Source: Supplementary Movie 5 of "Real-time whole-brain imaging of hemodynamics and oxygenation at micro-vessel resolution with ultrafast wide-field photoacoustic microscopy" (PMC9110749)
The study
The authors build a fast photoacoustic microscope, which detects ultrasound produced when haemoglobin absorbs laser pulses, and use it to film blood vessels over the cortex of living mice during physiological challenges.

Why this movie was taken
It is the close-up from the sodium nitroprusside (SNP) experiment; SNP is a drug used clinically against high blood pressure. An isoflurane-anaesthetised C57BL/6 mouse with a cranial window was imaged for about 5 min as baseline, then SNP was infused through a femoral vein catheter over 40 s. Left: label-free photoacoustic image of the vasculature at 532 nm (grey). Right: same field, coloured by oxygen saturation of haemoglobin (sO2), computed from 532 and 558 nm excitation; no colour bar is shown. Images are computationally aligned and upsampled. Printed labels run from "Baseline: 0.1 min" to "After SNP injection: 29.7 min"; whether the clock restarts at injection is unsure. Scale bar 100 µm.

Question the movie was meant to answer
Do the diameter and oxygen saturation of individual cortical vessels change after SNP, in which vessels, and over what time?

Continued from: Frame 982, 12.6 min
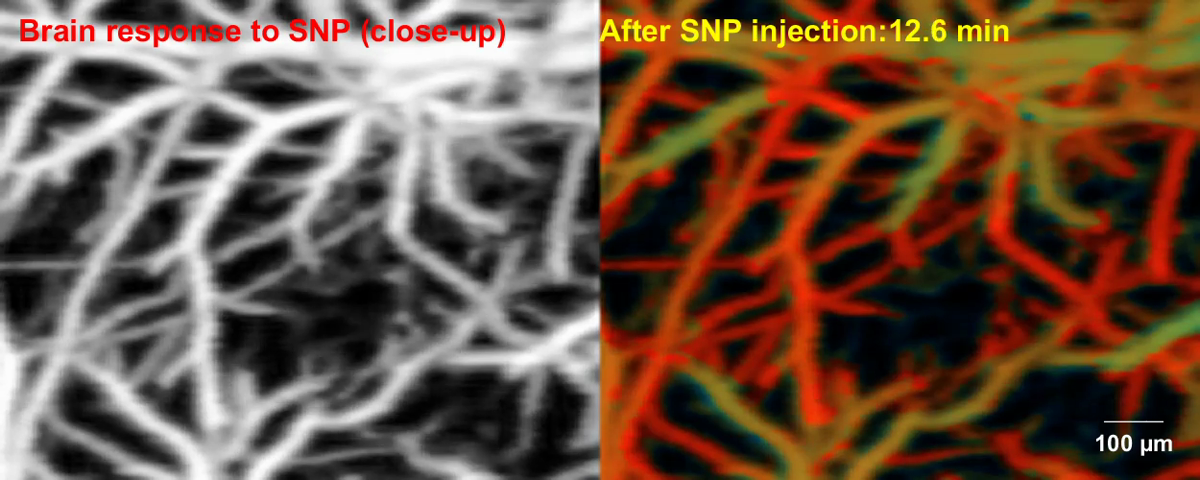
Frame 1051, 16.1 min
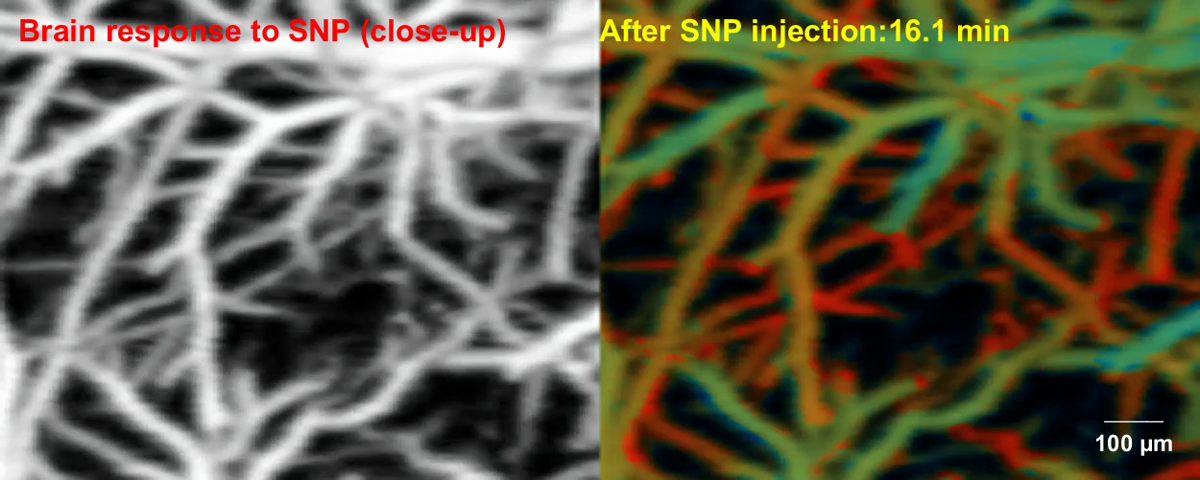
The larger cortical vessels end this interval reading less oxygenated, but only after further reversals. Apparent saturation slips by 13.2 min, partly recovers at 13.8, falls at 14.4, stands high at 14.8 to 15.4, then drops to the interval's lowest reading by 16.1. The trunk, its tributaries, and the curved and oblique vessels move together without a sustained calibre change, so SNP-driven arteriolar tone is unlikely to be responsible. Unlike the response in the first minutes after SNP, veins and probable arterioles fall together from the outset and veins stay within their baseline range. Shared arterial changes or pulse-energy drift still fit, and whether this latest drop persists is unknown.

Many fine branches stay near the top of the scale, as at 11.6 min. Oxygen extraction should not spare small venules while lowering the veins they feed, so clipping or overestimation in thin vessels is probable. The oblique vessel now reads about like the curved one, as expected if both are arterioles.

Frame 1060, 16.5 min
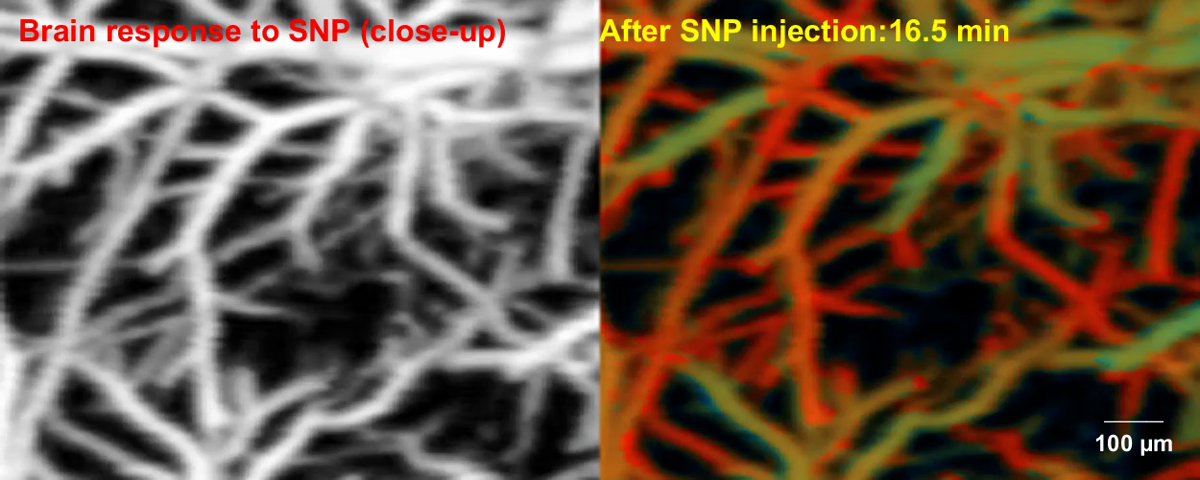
The drop in apparent saturation at 16.1 min does not persist, so it gives no evidence of a late fall in oxygen delivery. The bed rises only slightly by 16.4 min, then steps up within seconds at 16.5. The vein trunk, its tributaries, and the oblique and curved vessels all shift, the short tributary stays among the lowest, and no major vessel changes calibre. The step resembles the one at 2.0 min, before the drug, so pulse-energy drift or a shared arterial change fits better than SNP or changed tone. It differs from the recovery at 3.7 min, which ended minutes of low venous readings.

Fine branches already near the top barely move, while dimmer-reading neighbours climb to join them, as expected if the scale clips there.

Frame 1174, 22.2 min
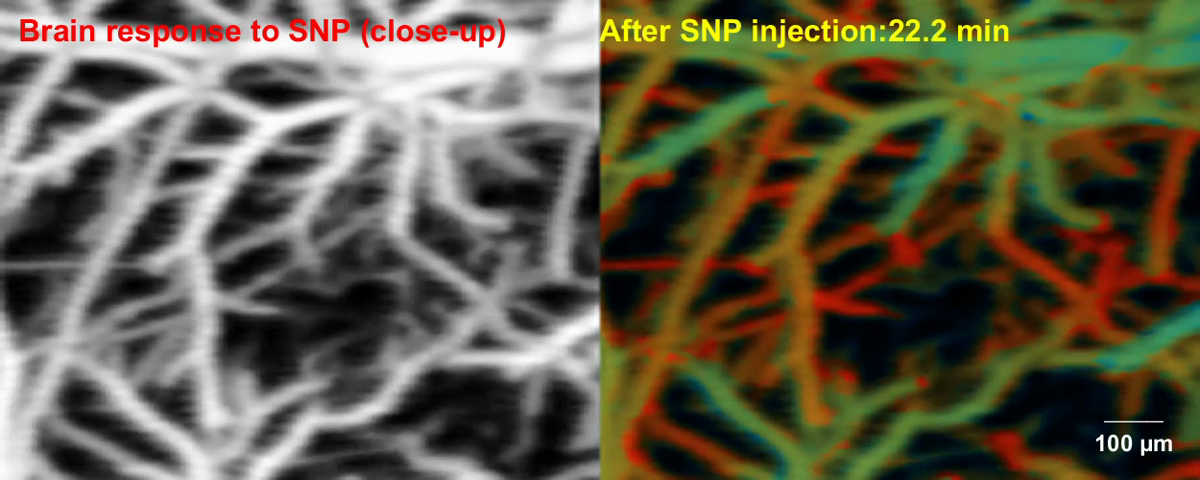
The cortical bed ends this interval reading less oxygenated, but it gets there through reversals, with no clear change in arteriolar tone. Apparent saturation falls by 17.4 min, largely recovers at 18.4, stays lower at 19.4 to 20.3, partly recovers at 21.3, then is among its lowest at 22.2. The trunk, its tributaries, and the curved and oblique vessels all follow these turns at similar calibre, although jagged, motion-like edges from 19.4 min could hide small changes.

This time many fine branches also leave the top of the scale, so the shift is bed-wide. Slower flow alone would mainly desaturate veins; lower arterial oxygen, perhaps from depressed breathing under prolonged isoflurane, or pulse-energy drift fits better. The average has slipped slightly from the somewhat raised values after about 5 min, but only to about where it stood before SNP, so no late oxygen deficit is shown.

The fine vessels of the central gap have regained nearly all their baseline signal, extending the refilling that began around 9 to 11 min.

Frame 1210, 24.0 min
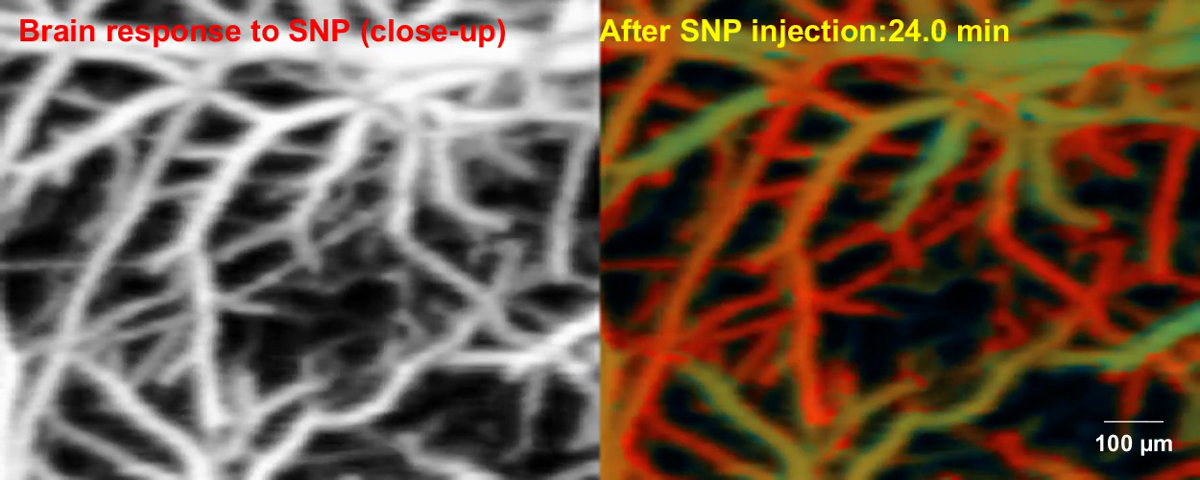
The low cortical saturation at 22.2 min gives way to further swings. The bed stays low at 22.5 min, rises by 22.8, falls back by 23.1, remains lower through 23.7, then climbs again by 24.0. The trunk, its tributaries, and the curved and oblique vessels all follow, and the short tributary stays among the lowest. Across these reversals the veins average close to their level before SNP.

The major vessels keep their calibres, so arteriolar tone is probably steady. Swings this large within about 20 s mean that readings a minute apart could easily suggest a false trend. Flow or tissue extraction should affect veins most, so pulse-energy drift or shared arterial changes still fit better than SNP.

The curved vessel's lower part reads above its end near the trunk. Overlap with the poorly oxygenated trunk, or bias in the calculation, could produce this gradient in an arteriole; a draining vein would show it too.

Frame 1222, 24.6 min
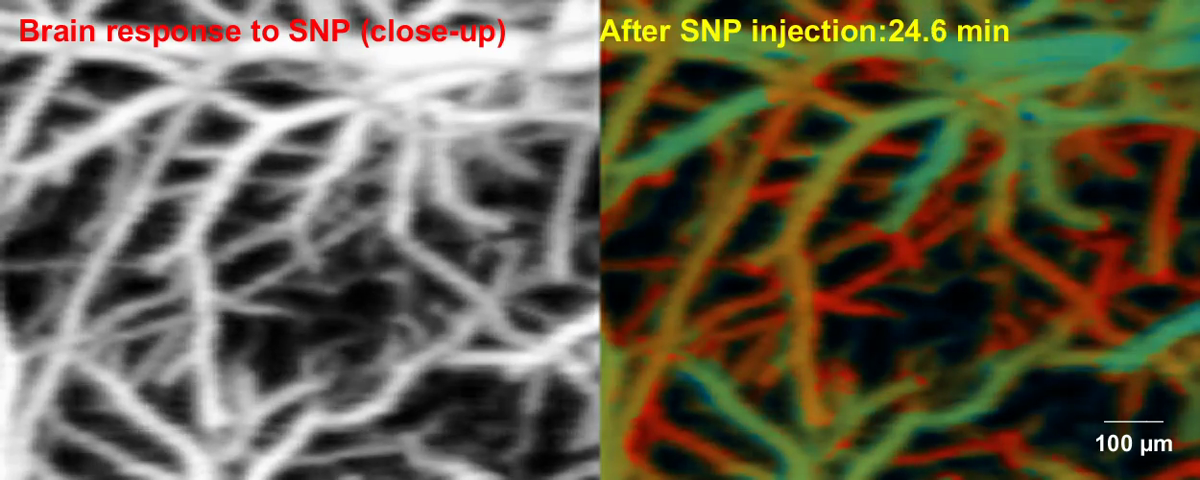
The rise in cortical saturation at 24.0 min is lost again within about 35 s, so it was no lasting recovery of oxygen delivery. Apparent saturation slips slightly by 24.1 min, drops most by 24.3 and remains low at 24.6. The trunk, its tributaries, the lower branching vessels, and the oblique and curved vessels all fall at unchanged calibre, so arteriolar tone is probably steady.

Several fine branches between the oblique and curved vessels now leave the top of the scale, while others stay there, consistent with uneven clipping. Because the probable arterioles fall too, greater tissue extraction alone fits poorly; lower arterial oxygen or pulse-energy drift remains likelier than late SNP action.

The curved vessel's lower part still reads above its end near the trunk. A gradient that survives a shared shift is sturdier than absolute readings, but overlap with the trunk or a fixed calculation bias would survive too, so it does not identify the vessel as a vein.

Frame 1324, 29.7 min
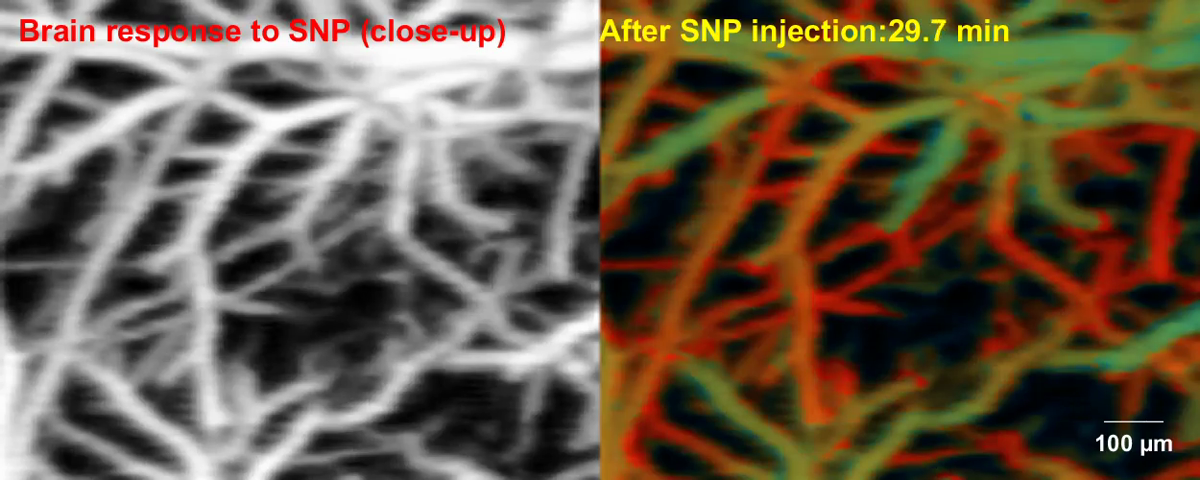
The cortical bed ends the movie within its familiar swings and close to its state before SNP. Apparent saturation reverses every minute or so, high near 26.9 min, low near 27.5, low again at 29.5 to 29.6 and partly recovered at 29.7. The trunk, its tributaries, and the oblique and curved vessels move together, and the short tributary stays among the lowest. A shared arterial change or pulse-energy drift fits better than altered extraction. The veins' average matches that before SNP.

The major vessels keep their calibres, so arteriolar tone is probably steady, and the fine vessels of the central gap are back to baseline brightness.

Across the movie, the clearest drug response is a transient loss of oxygen. Veins fell within about 20 s while the probable arterioles held; from about 1.5 min both fell, deepest at 2.5 to 3.2; arterioles recovered near 3.3 and veins near 3.7. Vessels widened by a few per cent meanwhile, and fine vessels dimmed for much longer. Increased extraction during slowed flow, later joined by lower arterial oxygen, explains this best, though neither flow nor pressure was measured.

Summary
Pial arterioles feed cortical capillaries, and veins drain them. Arteriolar tone sets resistance, and venous saturation reflects oxygen delivery against consumption. SNP releases nitric oxide, known to relax vascular smooth muscle, but it also lowers systemic pressure, so its net effect on cortical flow is uncertain.

Before SNP, apparent saturation swung across the whole bed without a lasting trend. From about 0.2 to 0.3 min after injection the veins lost oxygen while the probable arterioles (the oblique and curved vessels) held theirs, as when flow slows and tissue extracts more. From about 1.5 min the arterioles dipped too, and both were lowest in several dips between 2.5 and 3.2 min, so arterial oxygen probably fell as well. Arterioles recovered near 3.3 min and veins near 3.7. Vessels widened by a few per cent during this period and were mostly back by 4.3 min. Fine vessels dimmed from about 0.4 min, were faintest at about 5 to 9 min, and refilled by about 20 min. From 3.7 to 29.7 min, saturation swung much as before the drug.

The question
For saturation, yes: veins show a clear, transient fall from 0.3 to 3.7 min, first alone and then with the arterioles. The trunk read below its lowest baseline value in about four-fifths of the frames sampled between 0.3 and 3.6 min. The study's whole-brain movie shows the same time course, and its plotted oxygenation of two vessel groups falls to about 40% and 60% of baseline. The 2.0 min baseline, 0.3, 1.3 and 3.7 min frames show the contrast. Absolute sO2 cannot be read here, but the study's hypoxia movie confirms which end of the scale is low. No lasting change remains: late average venous readings match baseline.

For diameter, the answer is weaker. Probable arterioles widened by about 4 to 10% and surface veins by about 3 to 8%, from about 0.3 min until roughly 4 min, close to the resolution of this display. Uniform blur alone would not produce this, but local focus changes could contribute.

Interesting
Veins fell first, arterioles later, and arterioles recovered about 20 s before veins. This order separates increased extraction from a fall in arterial oxygen. Nitroprusside can worsen lung oxygenation by blocking hypoxic pulmonary vasoconstriction [PMC13494080], which might explain the second phase; depressed breathing is an alternative. Confidence in the sequence is high, in the cause low. Arterial pressure, breathing, pulse oximetry and red-cell velocity recorded together would test it.

Fine vessels dimmed to about two-thirds of baseline in the central gap while larger ones stayed bright, and took far longer to recover than oxygenation did. Capillaries may have held fewer red cells, perhaps through low pressure or pericyte tone. Confidence is moderate to low because focus could do this. Two-photon imaging of labelled plasma and red-cell flux would distinguish unfilled capillaries from defocused ones.

Apparent saturation also swung within seconds in veins and arterioles alike, for example at 2.0 min before SNP and 16.5 min after. Breathing or pulse-energy drift could cause this. Straight edges at 1.9 min after SNP show that strips of the field were not updated together, which does not decide between them. Per-pulse energy monitoring beside pulse oximetry would.

